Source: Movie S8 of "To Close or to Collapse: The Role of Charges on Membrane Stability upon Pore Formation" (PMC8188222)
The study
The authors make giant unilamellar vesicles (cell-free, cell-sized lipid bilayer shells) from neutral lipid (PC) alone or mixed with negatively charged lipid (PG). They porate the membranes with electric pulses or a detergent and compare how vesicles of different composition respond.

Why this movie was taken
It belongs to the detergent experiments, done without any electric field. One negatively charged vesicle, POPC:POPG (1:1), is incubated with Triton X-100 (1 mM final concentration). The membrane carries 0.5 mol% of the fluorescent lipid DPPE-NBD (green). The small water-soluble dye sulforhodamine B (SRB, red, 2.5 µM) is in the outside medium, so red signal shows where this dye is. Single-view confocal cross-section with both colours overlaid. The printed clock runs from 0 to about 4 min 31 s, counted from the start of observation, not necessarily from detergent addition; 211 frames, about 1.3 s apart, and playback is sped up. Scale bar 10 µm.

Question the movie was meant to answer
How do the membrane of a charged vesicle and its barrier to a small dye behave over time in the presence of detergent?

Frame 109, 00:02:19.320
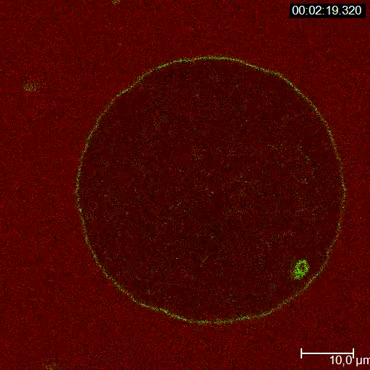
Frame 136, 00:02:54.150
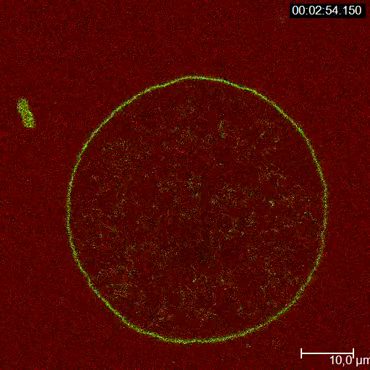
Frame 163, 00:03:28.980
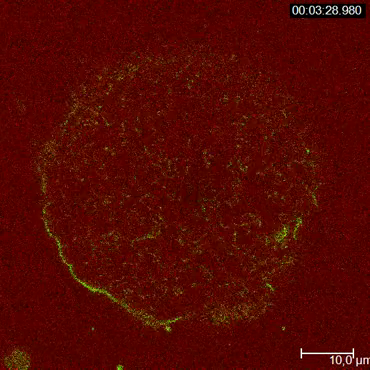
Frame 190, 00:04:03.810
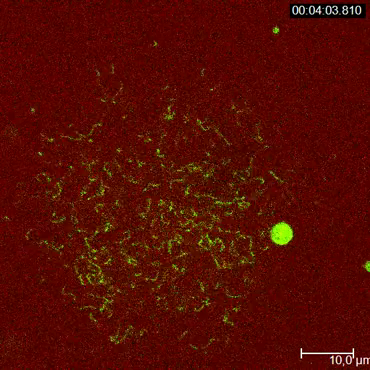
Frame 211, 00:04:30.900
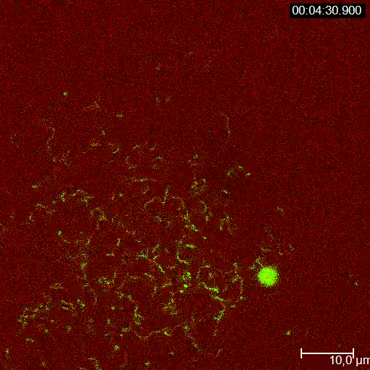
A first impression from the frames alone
The post-collapse threads may be internal tubules that were already there, not fragments of the burst outer membrane. After the NBD sensitivity jump near 2:41 the lumen shows a thread-like DPPE-NBD texture that the surrounding medium lacks, while the rim is still whole. A faint patch of NBD specks is also visible in the lumen in the first frames, though close to noise. After collapse, threads fill the whole disc, including its centre. A shell breaking up in place should at first leave a ring of fragments in a confocal section. The second sensitivity jump near 3:42 makes the threads look suddenly formed. Known work reports inward nanotubes in PC:PG vesicles. Inference: the burst may expose a hidden lipid reservoir, so that tubule formation comes before pore collapse and is separate from it.

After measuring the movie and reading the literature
Threads already fill the vesicle before it bursts
In this one charged lipid vesicle a tangle of thin membrane threads is already visible inside at least 45 seconds before it bursts, so the tangle seen afterwards was not all made by the burst, and much of its sudden appearance comes from two rises in camera sensitivity.

Three limits come first. In this movie no thread can be followed through the burst. The share of threads inherited is measured in one vesicle. Whether a lipid reservoir helps cause the burst is untested.

A charged vesicle in detergent stays whole for over three minutes, leaks dye, collapses and leaves a disc-shaped tangle of green threads. The paper ties those tubes to bursting. The first reader asked whether they were already there. They were.

Green sensitivity was raised twice, which hides this. In frame 126 the change falls partway down one scan; another comes between frames 172 and 173. Frames 127-172 share one setting, apart from slight haze or drift in the last five, and the burst at frame 162 lies within them.

Within that window the intact vesicle already holds threads, to its centre. Green is about three times the outside level and correlated texture about ten times, although red dye is nearly equal on both sides. After collapse, green above background is 1.4-1.5 times higher, texture 1.5-1.7 times, and a small edge surplus fades within seconds. I infer that the larger part of the early remnant is inherited and that the shell added the rest. This assumes that old tubes stay in the optical section; a focus change could shift the share either way.

All three calcium-free detergent vesicles (S6, S7, S8) show internal threads before the pore. In S7 the same tubes keep place and shape for about three seconds after the shell opens, matching better than every one of 307-345 other positions, while one tube-free box falls to chance; a second control box is erratic. In S6 the threads can be recognised before and after by eye, but correlation does not confirm it. In electroporation movies S2 and S3, without clear threads beforehand, remnants form a clump or arc instead of a filled disc.

The likely cause is ordinary. Electroformed PG vesicles grow inward nanotubes from leaflet asymmetry (PMC6081385), and the paper's supplement says so. Figure 5D itself shows threads inside the intact vesicle. Missing from the text is the statement that the detergent remnant is partly inherited.

When the tubes arose is open: the first two minutes are too dim, and no detergent-free vesicle was filmed at this setting. The sphere loses about 11% of its apparent area before bursting, but thread texture stays flat over the part that can be compared, which speaks against area flowing into tubes then. Stacks at one sensitivity, begun before detergent, would settle timing and share. This corrects how one movie is read; novelty is modest.

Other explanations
1. Threads made by the burst (paper's wording for Fig. 5D). As sole source excluded in S8 by threads before the break, centre included: 0.03. As the larger part: 0.22. As a contributor: 0.85, from the rise after the burst and rim debris in frames 163-169. 
2. Noise, red bleed-through or compression before the burst. Outside has equal or higher red with 8-12 times less texture; Methods state sequential acquisition. 0.03. 
3. Top or bottom membrane out of focus. Radius about 24 µm (127-135 px, ~53 px per 10 µm), poles far from the section, texture sharp and even. 0.03. 
4. Tubes made or multiplied by Triton rather than by preparation and dilution. Cannot be separated: texture is flat in frames 128-160, earlier frames too dim, no detergent-free confocal vesicle at this setting. Triton-made or amplified 0.4. The radius rises 130.2 to 134.9 px (frame 71), then falls to 127.0 by frame 159, about 11% of apparent area; but thread texture does not rise while the radius falls in 127-160, which speaks against area passing into tubes in that interval. Solubilisation, volume loss or focus drift remain.

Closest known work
Nearest: PMC6081385 (opened): electroformed DOPC/DOPG vesicles carry inward tubes under 200 nm from leaflet asymmetry, some directly after harvest, more on deflation. Same: charged electroformed vesicles, inward tubes. Differs: no detergent, no collapse. What is left as new is small: in three detergent-treated POPC:POPG vesicles tubes precede the pore, and in one they supply a substantial part of the remnant. 
PMC8564416 (opened): lumen nanotubes as area reservoir, including DOPG:cholesterol vesicles; no detergent bursting. 
PMC11481189 (opened): oxidation-driven explosion with tubules sprouting from the retracting edge; tubules made at the rim, not inherited. 
PMC8188222: source. PMC6733941 and PMC9208007 (detergent on sub-micron vesicles) seen in search only. Searches 22, 23, 28, 29, 34, 35 found none that separates inherited from burst-made tubes; openly licensed papers only.

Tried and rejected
Following threads in S8 by correlation: no better than null. First two S7 persistence tests: thread-free boxes matched as well or better because of fixed camera pattern; replaced by pattern-subtracted test, in which one of two control boxes is still erratic. S6 persistence by correlation: fails after frame 35 and controls outscore threads; kept as a by-eye result only. Dating the network in frames 1-110: confounded by low sensitivity and rising red. Area moving into tubes as the sphere shrinks: not supported in 127-160, texture flat. Comparing brightness across frames 126 or 172: settings change.

